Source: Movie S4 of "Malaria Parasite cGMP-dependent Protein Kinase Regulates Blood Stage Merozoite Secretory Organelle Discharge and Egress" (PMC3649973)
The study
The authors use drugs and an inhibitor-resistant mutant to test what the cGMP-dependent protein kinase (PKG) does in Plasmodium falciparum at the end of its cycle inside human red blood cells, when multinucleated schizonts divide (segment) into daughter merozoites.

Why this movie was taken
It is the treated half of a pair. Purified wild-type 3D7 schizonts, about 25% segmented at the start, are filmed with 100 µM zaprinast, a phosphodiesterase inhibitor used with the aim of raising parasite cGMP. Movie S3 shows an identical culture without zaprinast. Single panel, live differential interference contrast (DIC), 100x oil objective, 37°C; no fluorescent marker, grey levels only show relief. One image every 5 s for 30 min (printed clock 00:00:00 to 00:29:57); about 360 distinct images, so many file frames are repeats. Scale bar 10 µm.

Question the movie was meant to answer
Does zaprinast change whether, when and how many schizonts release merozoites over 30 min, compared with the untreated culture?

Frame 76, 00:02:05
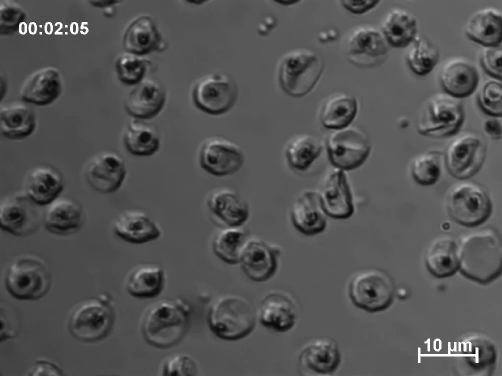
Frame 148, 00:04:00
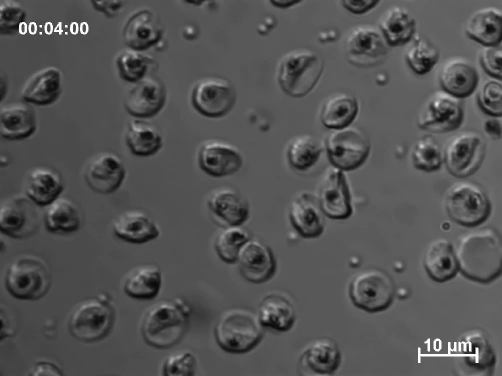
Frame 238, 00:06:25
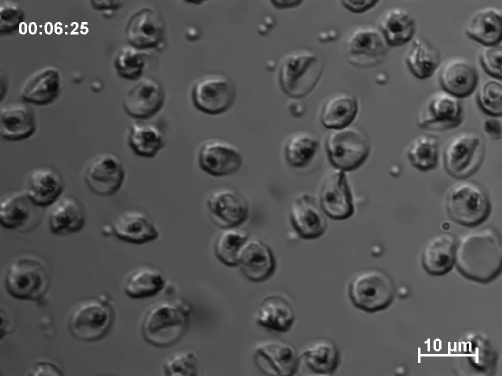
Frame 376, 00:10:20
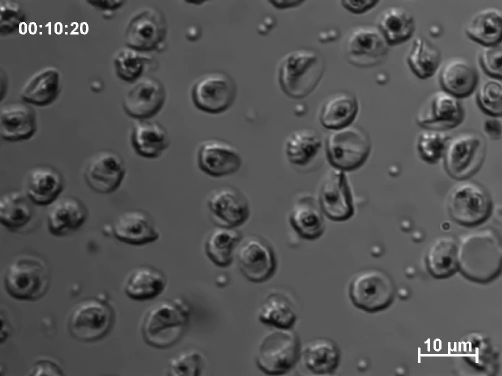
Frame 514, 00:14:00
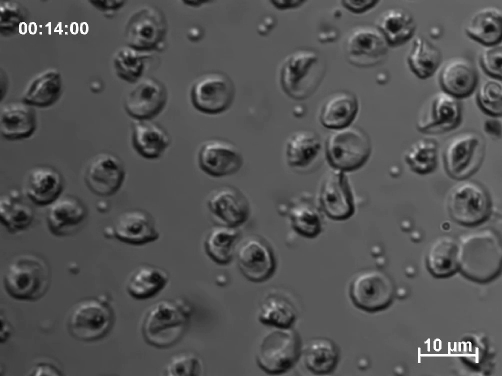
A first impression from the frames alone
A crenated or knobbed surface predicts which schizonts will open within the half hour. Seen: the seven parasites that clearly acquire or carry knobs all either burst (five) or loosen into rosettes (two) by 29:57, while most smooth cells stay closed. One lumpy parasite near the bottom edge is a possible exception, and several smooth parasites also burst, so knobs look nearly sufficient but not necessary. Inference: host cytoplasm may shrink or lose tension onto the finished merozoites well before rupture, giving a label-free sign of readiness. This goes beyond treating knobs as only one route to rupture.

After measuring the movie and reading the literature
Lumpy parasites open more often, not always
In one half-hour movie of malaria schizonts under zaprinast, 6 of 11 parasites with an irregular outline opened against 4 of 29 smooth ones, but an automatic count of beads did not predict opening, and in the untreated movie 9 of 11 irregular parasites stayed shut.

At the end of its cycle a Plasmodium falciparum schizont is a bag of merozoites inside a red cell. The first reader saw that parasites with knobbed outlines nearly all opened during the zaprinast movie, and proposed that knobs forecast rupture because the host cell tightens onto finished merozoites.

The tests that would settle this cannot be run: there is no segmentation marker, host membrane dye or second scorer. Of those I could run, several went against it. An automatic bead count did not separate future openers (AUC 0.41-0.58), although it ranked the three true rosettes first, first and third. A strict knob score at two minutes was not significant (2 of 3 against 8 of 37), nor was irregularity when only full bursts counted (4 of 11 against 4 of 29).

What remains is a looser association by eye. Of 40 tracked schizonts ten opened, eight scattering and two loosening, between about 16 and 29 minutes. The seven named cells behave as described. In shuffled crops scored before decoding, 6 of 11 irregular against 4 of 29 smooth cells opened when scored at two minutes, and 8 of 13 against 2 of 26 at ten. "Nearly sufficient" fails: about half stayed closed, including the suspected exception.

The untreated movie does not repeat it clearly: 2 of 11 irregular and 0 of 15 smooth cells opened (p=0.17), and several irregular cells sat unchanged for about 28 minutes. After washout of a PKG block, when 35 of 38 cells opened, a higher score went with earlier opening (medians 14.6, 18.7, 21.5 minutes). Knobs are not the only route: some cells become smooth and spherical before bursting.

The best explanation, inferred, is that an irregular outline partly reflects maturity. The paper states that zaprinast preferentially ruptures segmented schizonts; Figure S6 shows segmenters falling from about 11.5% to under 1%. Figures 4, 5, 6 and S5 show no outline scoring. Other groups describe a flower form of about seven minutes with host shrinkage (PMC3564835) and an irregular vacuole of about twelve minutes before rounding (PMC11731718).

Host shrinkage as the cause is untested: my area measurement failed. What is left as new is small: live counts showing that irregular parasites may open or wait, and a timing trend in one movie. It claims nothing beyond these fields.

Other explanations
1. Early host-cell shrinkage or loss of tension. For: PMC3564835 lists erythrocyte cytoplasm shrinkage in pre-egress shape change; halo around d and H thins by eye. Against: that stage averages 6.8 min, whereas f, b and B are irregular 16 min or more before opening; S3 cells stay irregular about 28 min. Not measurable here. About 0.12.
2. The strong knobs are the loosened rosette, after egress has begun. For: f from about 16 min, B in its last minute, k late; bead count detects rosettes but not earlier openers. Against: eye-scored irregularity at 2-10 min still separates. About 0.13.
3. Rolling or creased host membrane. For: k moves about 20 px; D and s26 look creased. Against: f, b and R keep beading in place. Not tested separately. About 0.05.
4. Chance plus outcome-aware scoring: one scorer who had seen overview sheets. About 0.05.
Separate route: i, L and d round up before bursting, as do S1 c11, c23, c33, so knobs are not necessary.

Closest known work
PMC3649973 (source, opened) is nearest: segmented schizonts preferentially lost under zaprinast. Same biology; differs in using fixed Giemsa populations, not outline of live cells.
PMC3564835 (opened by keyword): flower form before egress with vacuole swelling, erythrocyte cytoplasm shrinkage and poration, 6.8 min on average, n=55, seen live. Differs in being shorter and later than the irregular phase here.
PMC11731718 (opened by keyword): segmented schizonts keep an irregular vacuole about 12 min, round up in under 2 min, then the vacuole ruptures; inducers shorten the steps. Differs in using fluorescent vacuole reporters; in the passages read, outline was not tested as a forecast.
PMC4608996, PMC5612957 (search abstracts only): host cytoskeleton and poration before egress.
Left as new: only counts of irregular live cells that opened or waited, and the S1 timing trend.

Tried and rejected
Bead count: null, and it passes its rosette control, so it counts against early beading as a forecast. Strict knob score at 2:05 and about 18 min, and bursts-only at 2:05: not significant. Difference in opened fraction of irregular cells, S4 6/11 vs S3 2/11: p=0.18, so a zaprinast effect on them is not shown. Projected area: single-cell ratios 0.05 to 3.7, discarded. First S3 tracking lost cells, so later S3 scores were not used; retracking lost several drifting cells, excluded. Some sampled S1 images are corrupted; opening times good to 1-2 min, two cells excluded. Multiple time points and cut-offs were tested without correction. I was the only scorer and had seen overview sheets.

